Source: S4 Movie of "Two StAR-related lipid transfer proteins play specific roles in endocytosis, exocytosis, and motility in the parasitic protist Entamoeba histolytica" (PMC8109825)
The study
The authors examine two lipid transfer proteins, EhLTP1 and EhLTP3, in the parasitic amoeba Entamoeba histolytica. They silence or overexpress each one, test uptake, secretion, movement and damage to host cells, and film the tagged proteins in living trophozoites (the motile form of the parasite).

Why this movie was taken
It is part of the basic description of where EhLTP3 is in living cells with no host cells mentioned as added. The trophozoites overexpress EhLTP3 with GFP fused to its amino terminus; green is GFP-EhLTP3, the only colour shown. There is a single panel, 512 by 512 pixels. Live imaging in the paper used a Zeiss LSM780 with a 63x/1.4 oil objective, with cells sealed under a coverslip at 35 °C. Companion movies show GFP-EhLTP1 and a GFP-only control. Frame interval, total duration and scale are not stated for this movie, and no clock or scale bar is visible in the frames seen.

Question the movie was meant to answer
How is GFP-EhLTP3 distributed in living trophozoites, and how do the cell's shape and surface behave over time?

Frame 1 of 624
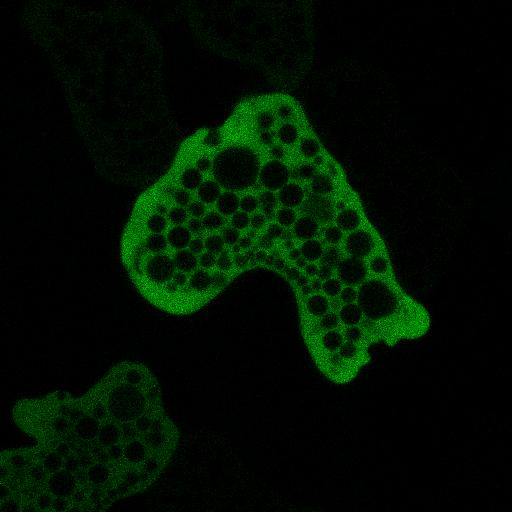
Entamoeba histolytica trophozoites crawl by pushing actomyosin-driven, pressure-filled pseudopods outward while their granular endoplasm streams in behind, and they feed constantly by macropinocytosis and phagocytosis, which keeps the cytoplasm packed with vacuoles. Lipid transfer proteins carry lipids between membranes through the cytosol, so EhLTP3 could be either soluble or docked on a particular membrane. The movie asks which, and whether that changes as the cell moves.

In this frame GFP-EhLTP3 fills the cytosol of the brightest trophozoite and is excluded from dozens of round vacuole lumens of very different sizes. No distinct rim marks the vacuoles or plasma membrane, so any membrane-bound pool is small or hidden by the soluble one. Diffuse signal alone cannot separate EhLTP3 behaviour from that of free GFP; the GFP-only control matters here. A larger, partly dim area among the vacuoles may be the nucleus or an out-of-focus vacuole.

The cell is already polarised into several lobes around a deep bay. Vacuole-free, evenly filled cytoplasm caps some lobes, as expected of hyaline ectoplasm in pseudopods, while a ragged notch between two lobes could be a retracting, uroid-like edge. Direction of travel cannot be judged yet. Neighbouring trophozoites are much dimmer, probably because expression varies, although focal depth may contribute.

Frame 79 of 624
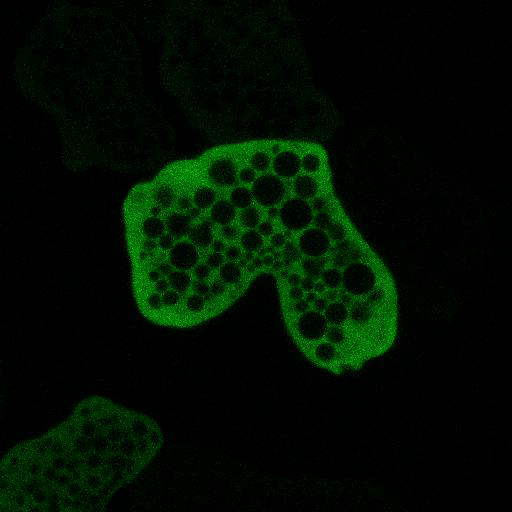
The brightest trophozoite is pushing and refilling its surface without crawling far. A short, narrow bleb bursts from the tip of the right lobe, then vacuole-free cytoplasm swells into a broad cap on the convex margin with a second at the left lobe, then into several angular protrusions at once. Two separate blebs next flank the left end while the right lobe caps as well, and the last caps sit mainly along the right lobe. Each is later invaded by vacuoles or smoothed away. This fits pressure-driven blebbing, known in *Entamoeba* (PMC11302856), in which membrane parts from the actomyosin cortex, cytosol rushes in, and a new cortex probably forms. The bay stays in place, lined by small vacuoles, so its cortex may be stiffer or better anchored.

The ragged notch I suggested might be uroid-like is better read as a gap between protrusions: it closed as the tip bleb spread, and similar notches appeared and vanished elsewhere.

GFP-EhLTP3 fills new caps evenly, with no rim at plasma membrane or vacuoles, supporting a largely mobile cytosolic pool. Fresh caps are brighter than older cytosol, but free GFP does the same in the companion control movie, so this need not mean that EhLTP3 is recruited. Less displacement by vacuoles is the likelier reason.

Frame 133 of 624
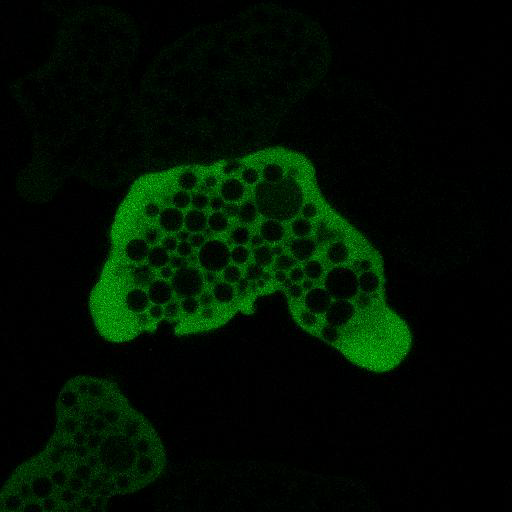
The brightest trophozoite keeps blebbing at opposite ends, so its protrusions compete and it gains little ground. Two caps first rise at the upper corners, beside small pointed projections on the right lobe. A balloon-like, narrow-necked bleb then bursts from the left margin and is filled by vacuoles within a few frames. The right lobe next swells into a rounded bleb, lets vacuoles in, and swells again into a larger one with vacuoles held behind its base, while caps shift around the left lobe. Cytosol probably flows through a local gap in the cortex, with the old actin network holding vacuoles back for a while; the quick refills show how brief that hold can be.

The bay has become wider and shallower, so my suggestion of a stiffer cortex there is weakened. A small finger on its edge outlasts several caps, perhaps a retraction remnant or an attached fold.

A large, sharply bounded, round compartment has come into focus with weak, even GFP-EhLTP3 signal, about a quarter of the cytosolic level, unlike the nearly black vacuoles. A similar one appears in the neighbouring trophozoite, so it is probably the nucleus, with the fusion protein entering only partly. A vacuole partly out of focus is less likely, given its crisp edge. Still no membrane rim is visible.

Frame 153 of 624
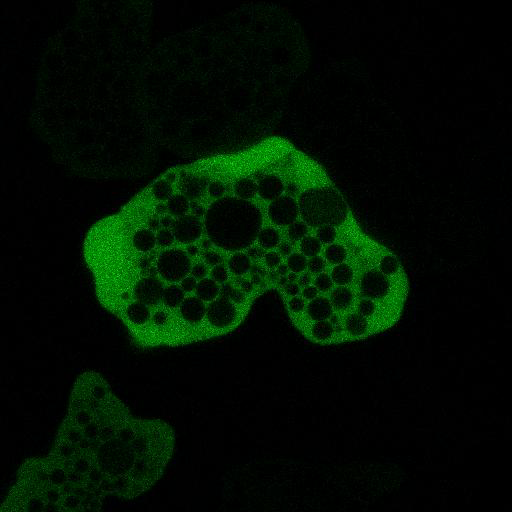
The brightest trophozoite shifts its blebbing from lobe to lobe. The right lobe's bleb refills with vacuoles and rounds off after a brief small bud on its flank, while caps form in turn at the upper left corner, the upper shoulder and then the left margin; by the end the shoulder and left caps grow together. The bay, which I called wider and shallower, is narrow and deep again, and its small finger has gone, so that finger was probably a temporary fold.

The notch in the lower left margin narrows into a small pocket, then disappears. It may have been smoothed out or sealed as a macropinosome; one focal plane cannot tell.

A very large vacuole rises into focus, blurred and then sharply black, rather than visibly forming by fusion. At similar size, the presumed nucleus keeps about a quarter of the cytosolic GFP-EhLTP3 signal against a few per cent in that vacuole, strengthening its identification. Streaming endoplasm probably carried it to the margin, where it looks flattened, suggesting it is deformable. The large vacuole shows no EhLTP3 rim either.

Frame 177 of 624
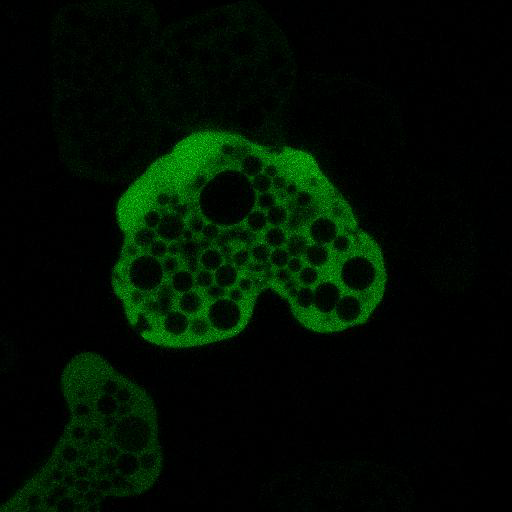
The brightest trophozoite runs through a full round of blebbing and draws itself into a more compact shape. Its left cap shrinks as vacuoles move into it, while the right lobe quickly pushes out a rounded, vacuole-free bleb that then shortens and merges into the lobe. After a quieter spell with few caps, a small upper-left bud appears and soon spreads into a broad cap, joined by another on the upper shoulder. The cortex probably regains control of the old sites before pressure breaks through elsewhere; the neighbour blebs too.

An angular, elongated dark compartment sits under the upper-left margin for much of the interval, then is lost from view. Another lies against the lower-left edge by the end. Their irregular outlines suggest membrane folds or young macropinosomes not yet rounded, but no closure is seen.

The presumed nucleus fades from focus, while the large vacuole keeps its size and stays dark. GFP-EhLTP3 still fills caps without marking any membrane, including around the angular compartments.

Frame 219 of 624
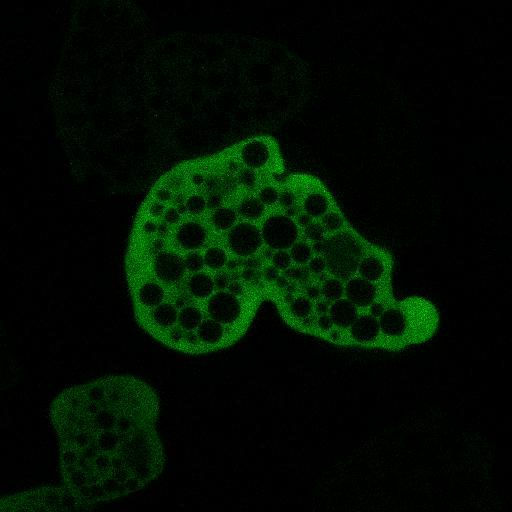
The brightest trophozoite moves its main outgrowth from the left margin to the right lobe and stretches that way, while its left edge ends only slightly behind where it began. At first, three or four separate blebs burst out along the left margin. As they widen and meet, they pinch the gap between two of them into a dark slit inside the outline, which vanishes almost at once, as a fold between blebs would. A last large left bleb then grows while the right lobe throws out its own necked bleb; the left one flattens, leaving a smooth edge.

An oval compartment beside that last left bleb behaves differently. It persists, becomes smaller and rounder, and joins the small vacuoles under the margin, so it is a possible macropinosome, although its closure is not seen.

Vacuoles refill the first right-lobe bleb, the lobe tapers, and a second necked, vacuole-free bleb forms at its tip. The presumed nucleus returns to focus and shifts into this lobe, so endoplasm is probably streaming rightward, perhaps driven by contraction elsewhere.

The very large vacuole flattens at the upper margin, blurs and disappears. Blurring favours drift out of focus over emptying. GFP-EhLTP3 stays cytosolic, with no rim clearly distinct from the bright cytosol near the margin and only weak signal in the presumed nucleus.

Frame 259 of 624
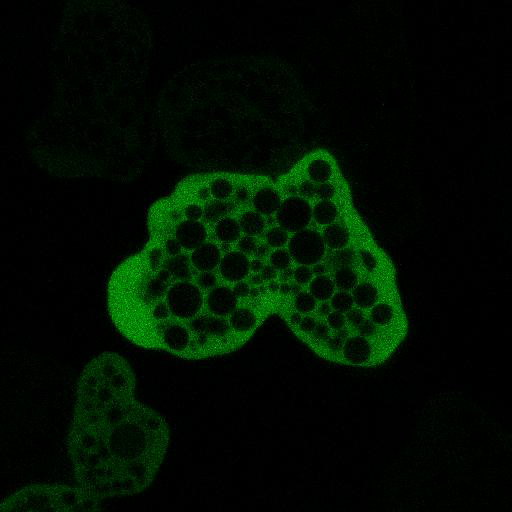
The brightest trophozoite switches its dominant outgrowth from the right lobe back to the left, again reshaping itself without sustained travel. The right lobe's necked bleb broadens and is absorbed as the tip draws back, leaving only low caps on its flank. Small left-margin buds then give way to a broad upper-left cap and finally a large, vacuole-free bleb. The ragged cleft just before that bleb has opened out by the end, further support for a fold between protrusions rather than a closing macropinosome.

Meanwhile an upper-right peak rises with a vacuole in its tip, so endoplasm can enter a protrusion early, perhaps where the cortex yields without a clean tear.

A vacuole-free zone also opens above the persistent bay without bulging outward. Its GFP-EhLTP3 signal stays close to ordinary cytosol and below the freshest caps, which are roughly a fifth brighter. A lack of vacuoles in the focal plane is therefore not enough to make cytosol as bright as a new cap; vacuoles just above or below may dim the zone. Free GFP also brightens fresh caps in the companion control movie, so the difference is not evidence for EhLTP3 recruitment.

The presumed nucleus mostly leaves focus, while the lower neighbour's comes sharply into view, again weakly filled and rimless. That neighbour also extends a lobe carrying vacuoles.

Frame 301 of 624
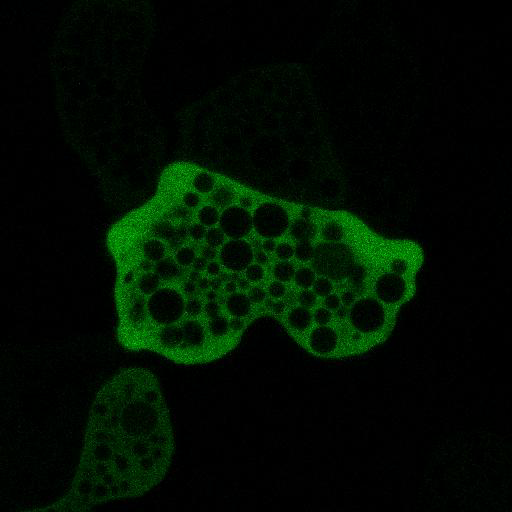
The brightest trophozoite keeps breaking out along its left side, then starts protruding at both ends and stretches between them. The previous left bleb quickly fills with vacuoles as a balloon-like, narrow-necked bleb swells at the upper-left corner. That shape fits cytosol forced through a local cortical gap, with one small vacuole slipping in. It soon shrinks to a low cap while a new bleb forms just below. The upper-right peak then flattens, the right lobe and the left margin bleb at the same time, and a hyaline projection finally extends from the right lobe's upper side.

Notches open along the upper margin, and a thin curved slit briefly separates a strip of cytoplasm at the lower left; both are gone by the end. The slit could be a fold beside a bleb or a macropinocytic cup, but no vacuole is seen closing from it. A new, small oval compartment lies just inside the left margin at the end, either another fold or a young macropinosome.

The presumed nucleus returns to focus toward the right lobe, still weakly filled. GFP-EhLTP3 keeps its pattern: cytosolic, even in the necked bleb, and without a distinct rim. The lower neighbour becomes teardrop-shaped, its thin end possibly a uroid or an attachment.

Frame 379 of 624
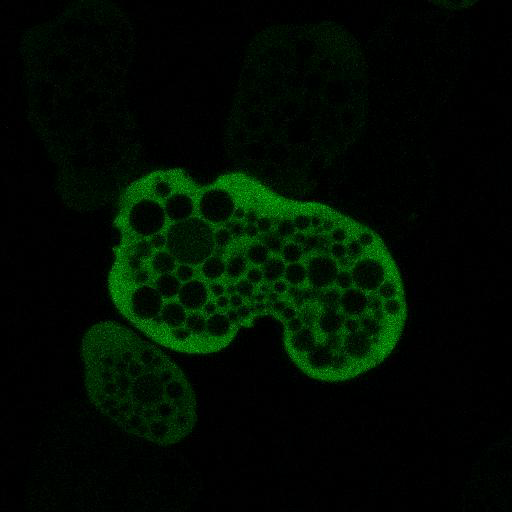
The brightest trophozoite first stretches to its greatest length of the movie so far, then cycles blebs at both ends and finishes with its left lobe refilled by endoplasm. A small necked bleb on the right lobe is followed by a large rounded one there while the upper-left corner caps; a large vacuole soon occupies the right-hand protrusion, so endoplasm follows quickly, and the bay flattens as the cell elongates. The right end then shortens. An upper-left cap follows, then a large vacuole-free bleb beside it, separated by a cleft. That bleb soon fills with vacuoles as a broader cap opens above. Large vacuoles enter this cap too, so whatever held them back, probably residual cortical actin, is removed or breached quickly. The bay is deep again.

The presumed nucleus, last seen toward the right lobe, reappears in the left lobe and shifts toward the refilled cap. If it is the same nucleus, endoplasmic flow has reversed, probably following the dominant outgrowth. GFP-EhLTP3 remains weak inside it and rimless, and cytosolic elsewhere.

The lower neighbour moves toward the brightest trophozoite, losing its thin end and becoming oval with a vacuole-free leading cap. Because that thin end trailed, it was probably a uroid or rear attachment that released.

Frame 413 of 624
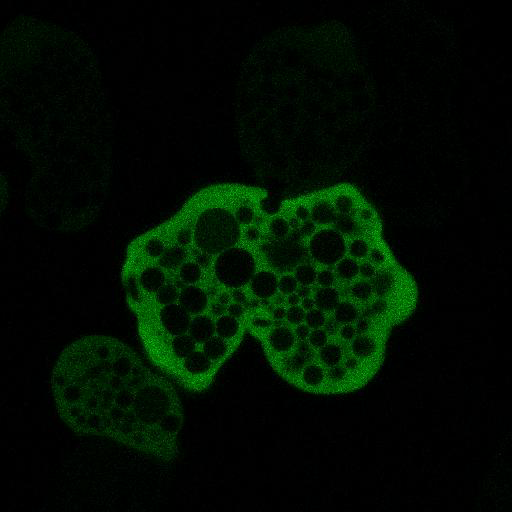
The brightest trophozoite keeps bursting out at scattered sites, and the bay now gives a good macropinocytosis candidate. A thin projection rises from the bay's right lip, leans across its inner end and meets the opposite wall, leaving a dark slit enclosed by cytosol in this plane. Actin-driven cup closure could do this, but one focal plane cannot exclude a fold still open above or below.

A curved slit in the lower-left lobe also looks enclosed at first, but then opens to the outside near the neighbour and smooths out, so that one was a fold. It shows that an enclosed look does not prove closure.

Elsewhere, a bleb carrying one vacuole forms at the upper-left corner and is absorbed, the lower-left lobe pushes out a pointed cap, and the right lobe abruptly extends a vacuole-free bleb that soon shortens. Notches remain at the upper margin.

The presumed nucleus stays in the left lobe, weakly filled, beside a darker vacuole that passes through focus. GFP-EhLTP3 is no brighter on the projection than in fresh caps, so it shows no clear enrichment there.

The lower neighbour extends a vacuole-free end that later narrows to a point, so a pointed end alone does not identify a uroid.

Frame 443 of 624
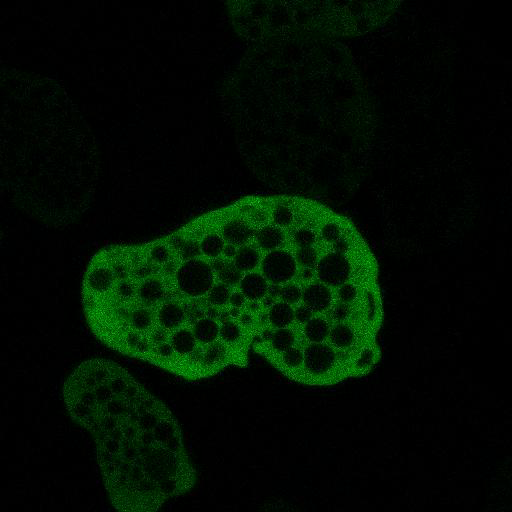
The brightest trophozoite stops splitting its effort between opposite ends and shifts leftward by about a twelfth of its length, a displacement similar to its earlier swing to the right. Two left blebs first grow around a ragged cleft, then vacuole-free cytosol fills the gap. A narrow-necked bleb shoots out from this front and widens into one broad lobe that vacuoles enter. The right side protrudes early but then draws in, ending with slits and small buds along its edge. Surplus membrane probably folds there as the cortex contracts, a uroid-like rear, though it may not last.

The presumed nucleus and a very large vacuole move into the advancing lobe, where the nucleus looks flattened beside the vacuole; both then leave focus, fitting endoplasm flowing toward the dominant outgrowth.

The slit in the bay shrinks in place and disappears as the bay's inner end fills with cytosol, with no rounded vacuole clearly left behind, so my macropinocytosis candidate is weakened. GFP-EhLTP3 stays cytosolic at both front and rear, without a distinct rim.

The lower neighbour elongates away behind vacuole-free caps, its presumed nucleus following.

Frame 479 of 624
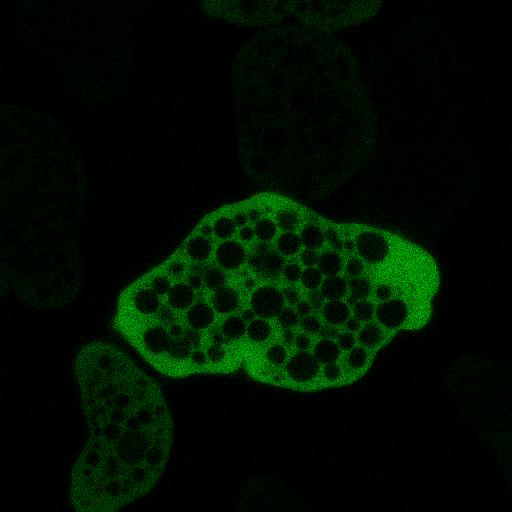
The brightest trophozoite reverses polarity: the right side that looked like a uroid-like rear becomes the leading end, while the left lobe narrows, grows ragged and draws in. That rear was therefore short-lived, as I suspected. Blebbing first tests other sites, with small caps beside the bay and an upper peak that takes in a large vacuole before being absorbed. A vacuole-free crescent then swells along the right flank and thins. Two separate blebs burst out there, and cytosol fills the cleft between them to make one broad lobe, with large vacuoles still held at its base. Contraction on the left may supply some of the pressure, while a weakened right cortex lets it escape.

Before the crescent swells, the curved slit on the right darkens, widens and moves inward from the margin until it lies against the vacuoles; then it is lost among them. Because it left the surface as a closed dark body instead of opening out, it is the best macropinosome candidate so far, although no fluid marker proves uptake. GFP-EhLTP3 around it is no brighter than the vacuole-free margin, so no separate rim can be made out, and it fills the new lobe evenly.

The lower neighbour briefly blebs toward the brightest cell, then bends into a crescent.

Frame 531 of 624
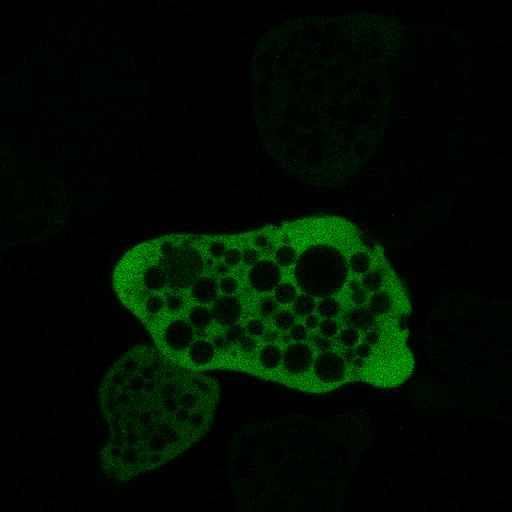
The brightest trophozoite fails to hold its rightward polarity. Its right lobe refills with vacuoles, then breakouts alternate along that side: an upper-shoulder cap, a lower-right bleb that widens into a crescent, an upper-right bleb that a large vacuole enters, a second large upper-shoulder bleb, and finally a lower-right bleb again. The left edge draws in meanwhile, then pushes back out behind a vacuole-free cap as the right margin retreats into notches, probably membrane folded by cortical contraction. Without a stable front, most of this outgrowth cancels out.

The presumed nucleus returns to focus and ends in the re-extending left lobe, again following outgrowth. A very large vacuole sharpens from a blur beneath the upper shoulder and stays there, so rising into focus explains it better than fusion. GFP-EhLTP3 marks neither boundary and remains cytosolic.

The bay opens into a gentle curve, so it is not a fixed structure. The lower neighbour blebs beneath the brightest cell, presses against it and rounds up with a pointed rear. The contact zone shows no obvious EhLTP3 enrichment.

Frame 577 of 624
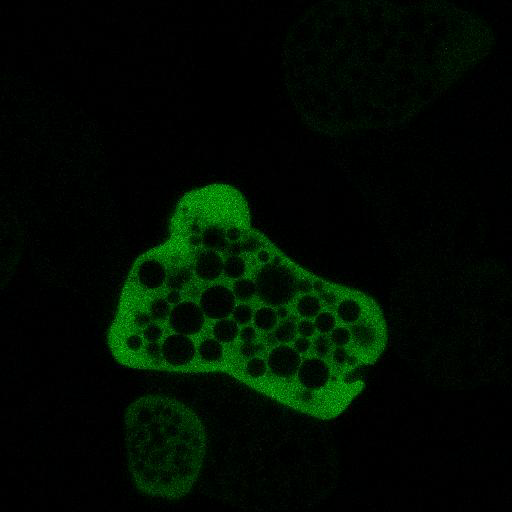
The brightest trophozoite gives up its left-right contest and opens a new protrusion axis, ending with a large, necked, vacuole-free bleb on its upper margin. The left cap first makes one more push, a fresh bleb carrying the edge outward by about a twelfth of the cell's length, then draws in to a ragged edge while the notched right margin swells smooth, supporting notches as folded membrane that pressure can unfold. An upper-left bud then comes and goes, a lower-right bleb bursts out beside clefts, and the upper bleb follows, with small vacuoles gathered at its base, perhaps held by remaining cortical actin. A hooked cleft persists at the lower right; cup or fold cannot be told apart.

The very large vacuole narrows and blurs in place, as expected if the focal plane slips past its widest part, though shrinkage is not excluded. The presumed nucleus also leaves view. GFP-EhLTP3 stays cytosolic and rimless, even in the fresh bleb.

The lower neighbour caps, briefly buds at its rear, then rounds up and separates, so its contact was not lasting. The upper neighbour moves away behind a vacuole-free front.

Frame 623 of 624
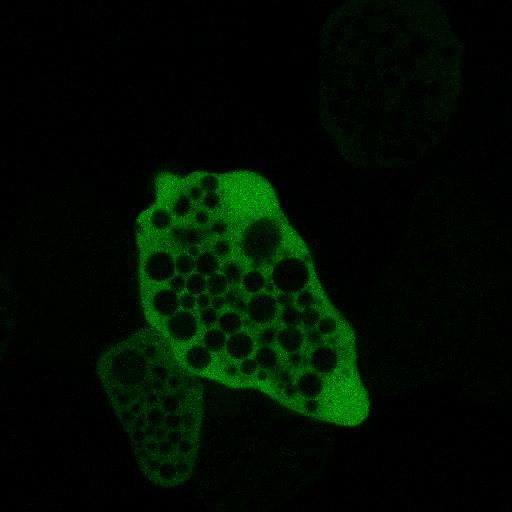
The brightest trophozoite ends the movie still shifting its breakout sites, now elongated between its upper end and its lower-right tip. The upper bleb is promptly absorbed as vacuoles enter it, leaving a small bud beside a deep notch. A lower-right bleb swells and is absorbed while that bud lingers, and a large vacuole-free upper-left cap follows. As this refills, the lower-right tip blebs again and the upper shoulder bulges out, leaving a ragged upper-left edge. The hooked lower-right cleft vanishes early with no clear internalised vacuole, favouring a fold.

The very large vacuole sharpens and widens, then blurs again beside the same neighbouring vacuole. This reversal favours focal shift over the shrinkage I left open.

The lower neighbour first caps away from the brightest cell, then reverses and presses against it again; its presumed nucleus moves into the contacting end, so endoplasm follows its new front too.

Throughout, GFP-EhLTP3 remains cytosolic, weak in presumed nuclei and without visible membrane or contact enrichment. In the companion control, free GFP also fills the cytosol and brightens fresh caps, so neither feature is specific to EhLTP3. A small membrane-bound or transient pool is not excluded.

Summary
The trophozoite moves its surface by pressure-driven blebbing, known in *Entamoeba* (PMC11302856). Cytosol probably bursts through local gaps in the actomyosin cortex, forming vacuole-free caps that granular endoplasm then refills. The brightest cell did this throughout, but its breakout sites kept changing, so most outgrowth cancelled out: its centre ended only about a quarter of a cell length from its start, toward the bay side, and stage drift is not excluded. It was lobed around a deep bay at frame 1, and broadly capped along its convex margin at 177. By 301 it was protruding at both ends, and it was longest soon after, near 321. It swung rightward by 219, leftward by 443 and rightward again by 479, each time by about a tenth of its length. At 443 folds gathered at the rear, and by 479 that rear had become the front, but the new polarity did not last. A new axis opened by 577, and at 623 the cell was elongated and pressed against a neighbour. The bay was lost along the way. The presumed nucleus often followed the dominant lobe, probably carried by streaming endoplasm. GFP-EhLTP3 filled the cytosol and each new bleb, stayed out of vacuole lumens and was weak in presumed nuclei. Frame interval is unknown, so rates cannot be given.

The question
The movie answers this partly. It clearly shows that GFP-EhLTP3 is mainly cytosolic, without a visible rim at vacuoles or plasma membrane (frames 1, 177, 301, 479, 623). Even filling of fresh blebs suggests a mobile pool. Fresh caps are about a fifth brighter than typical cytosol and fade toward it as they age. Free GFP in the companion control does the same, at least as strongly, so this is no sign of EhLTP3 recruitment. The control cell also pushes out vacuole-free protrusions, so these do not require EhLTP3 overexpression; whether overexpression changes their rate is not tested here. The movie also clearly shows a restless surface of blebs, refilling and folds, without stable polarity (177 to 479, 577). It does not exclude a small or brief membrane-bound pool: in the authors' dextran-uptake movie the same fusion protein is reported at the pinocytic cup, and a bright zone surrounds the closing cup. Most of the shape record here comes from one bright cell in one focal plane.

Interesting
First, GFP-EhLTP3 in the large, sharply bounded presumed nucleus is about a quarter of the cytosolic level, while large vacuoles hold a few per cent (143, 413, 531). No equally dim, even, round body was found in sampled frames of the free-GFP cell, as expected if free GFP enters the nucleus more freely. This suggests limited nuclear entry of the fusion; out-of-focus cytosol may add to the signal. I am moderately sure. A DNA stain and z-stacks would test it.

Second, vacuoles are held at the base of new blebs, then enter, sometimes early and even when large (479, and the refilling by 379). Residual cortical actin may act as a temporary sieve. The delay is clear, the mechanism a guess. An actin reporter such as Lifeact, with myosin inhibition, would test it.

Third, notches and slits between blebs have two fates. Many open out or vanish at once, and the notched margin swelled smooth after 531; folded membrane may supply area for the next bleb. A few become closed dark bodies that persist: one rounded among the vacuoles (around 199 to 219), another darkened, widened and moved inward (443 to 455). These are the best macropinosome candidates, without proof of uptake. A membrane dye with fluid-phase dextran and fast three-dimensional imaging would separate the two.

